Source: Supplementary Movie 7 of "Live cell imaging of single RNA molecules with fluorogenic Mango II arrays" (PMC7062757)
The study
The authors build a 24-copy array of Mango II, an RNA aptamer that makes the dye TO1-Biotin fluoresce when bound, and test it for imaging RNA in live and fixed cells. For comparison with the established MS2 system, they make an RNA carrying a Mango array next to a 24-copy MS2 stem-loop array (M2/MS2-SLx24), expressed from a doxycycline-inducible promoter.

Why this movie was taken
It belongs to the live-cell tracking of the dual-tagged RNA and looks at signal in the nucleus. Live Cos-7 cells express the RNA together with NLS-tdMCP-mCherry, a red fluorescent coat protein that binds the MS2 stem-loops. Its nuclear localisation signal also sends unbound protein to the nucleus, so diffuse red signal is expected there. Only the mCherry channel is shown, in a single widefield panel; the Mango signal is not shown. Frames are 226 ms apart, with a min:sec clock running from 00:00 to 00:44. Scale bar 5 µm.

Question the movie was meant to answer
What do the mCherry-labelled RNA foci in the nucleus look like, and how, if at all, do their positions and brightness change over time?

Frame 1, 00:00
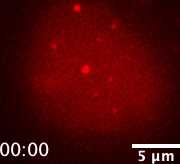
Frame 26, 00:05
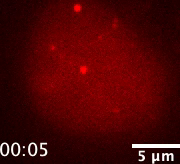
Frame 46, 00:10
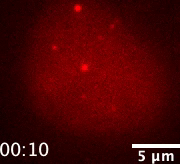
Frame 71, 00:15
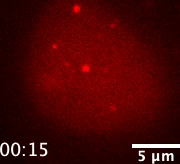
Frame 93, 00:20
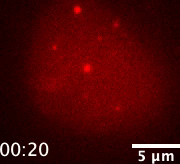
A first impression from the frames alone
The early 'mobile' RNA and later pocket RNA may be one particle sweeping out and back along an arc for the whole movie. Seen: measured relative to the deep focus, a faint spot in this region starts about 1 µm to one side of the line running straight away from the edge focus, moves to the other side by about 11 s, lies near the middle at 16-25 s, and returns almost to its starting offset by 39-43 s. It keeps a distance of about 2.3-3.2 µm, with gaps when it is invisible. The notes treated the spot lost at 4 s as released RNA leaving focus, then as several arrivals. Inference: one RNA exploring a corral roughly 1-1.5 µm wide explains these sightings economically. A net sideways shift of about 1.3 µm in 11 s implies very slow effective diffusion, a few hundredths of a square micrometre per second, plausible for a large nuclear RNA-protein particle. Several RNAs using the same channel remain possible.

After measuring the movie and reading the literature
Wandering nuclear RNA spot is not alone
In one filmed nucleus a faint RNA spot drifts sideways and about two thirds of the way back, but a second faint spot is present in the same area in 7 of 200 frames, so a single RNA cannot explain everything seen there.

The decisive test went against the proposal. The reader suggested that faint red RNA spots seen beside the deep bright focus throughout the movie are one particle swinging out and back along an arc, and said that two spots at once would refute it. In 7 of 200 frames, in five separate episodes, two spots are present 1.2-1.9 µm apart. A two-spot model gains 87-153 BIC units in those frames, whereas 67 later one-spot frames never exceed 40.5. The count is sensitive to threshold: a stricter single-frame cut leaves three frames. Still, one of those spots returns to nearly the same place over frames 21-65, so at least two particles use this region.

The movement itself is real. A spot is detected in 166 of 200 averaged frames, with no detections in control areas at that threshold. It begins 0.76 µm to one side, reaches about -0.6 µm by 9-12 s, sits between -0.6 and +0.3 µm through the middle and ends at +0.2 to +0.4 µm. The same path appears whether rotation is taken from five foci or from the edge focus alone. The return is therefore about 70%, not almost complete.

Could the sightings the reader listed still be one particle, with the other spot a separate visitor? Possibly. The two gaps require 0.74 µm in 4.7 s and 0.40 µm in 5 s, which slow diffusion allows, and averaged gap frames show a blurred patch near the later position. But this does not discriminate: 66% and 35% of random pairs of detections in the region are that close. The early spot also moves about three times faster than the late one, 0.026 against 0.008 µm²/s, and its motion is near-linear while the later motion is subdiffusive. Brightness and width do not identify particles. I put one continuing particle plus a visitor slightly below even.

The arc is not supported either: a quarter of other centres at the same distance fit the path as well as the deep focus. What is seen is position, coexistence and disappearance. Defocus, a chromatin corral and release from the bright focus are untested, and the result concerns one region of one nucleus. The two other movies opened could not test it.

The paper reports slow nuclear foci as a population and cites this movie for it, without describing these faint spots. Confined wandering of nuclear particles in corrals was described in 2004 (PMC535927). The behaviour is ordinary; what remains useful is the correction that at least two particles are involved.

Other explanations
1. A lone particle explains every sighting in the region. Against: 7/200 frames with two spots and a 1.57 µm step. Below 4%.

2. One particle (A, C, late track) plus a separate visitor B. For: gap distances are feasible, alternative links from B are poorer at low D (B at frame 53 to the late track 1.42 µm, P 0.009 at D=0.02, 0.38 at 0.1), and there is a blurred patch near the later position in frames 20-24 and 30-38. Against: early D is about three times the later one, and at the late D of about 0.01 the first link has P=0.06; random pairs fit equally well. About 45%.

3. Three or more RNAs in succession. For: two gaps of about 20 frames, a second particle shown, another transient spot at (110,81) in early frames, change of mobility. Against: nothing decisive. About 50%.

4. Noise, compression or rotation artefact. Against: no detections in controls, the two rotation frames agree, no repeated or spliced frames. Below 2%.

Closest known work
Nearest: PMC535927 (opened), Bacher 2004. Nuclear vimentin bodies and 100 nm beads show confined or obstructed diffusion in corrals with occasional moves to adjacent corrals, related to chromatin density. Same: slow, restricted wandering in the nucleus. Differs: artificial particles, 3D, 10 s steps over up to 20 min, chromatin labelled. Left as new here: only one 45 s instance with tagged RNA and two spots at once, which is not a new kind of behaviour.

PMC7062757 (source, opened): population statement that nuclear foci are slow.
PMC9537521 (opened): discusses mRNP diffusion and compaction; no comparable trajectory in the passages read.
PMC6901260 (opened): no passage matched tracking terms.
PMC5501912 (abstract only): mRNPs diffuse within the interchromatin compartment.
Searches aimed at older nuclear single-mRNP tracking papers did not return them.

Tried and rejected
Automatic scale-bar reading failed; supplied frames used. Raw BIC gains were not taken at face value: one-spot frames reach 40.5. Other frames flagged as double at some threshold (16, 18, 22, 39, 47, 48, 104, 105) were not counted. My first reading that small gap distances favour one particle was withdrawn after the random-pair check. My first statement that the motion slows with lag throughout was wrong: the early segment is near-linear, only later segments are subdiffusive. Brightness and width cannot identify particles (median amplitudes 57, 36, 43; widths 0.165-0.173 µm). Bleaching is too small to explain the gaps (nuclear mean 127 to 117).

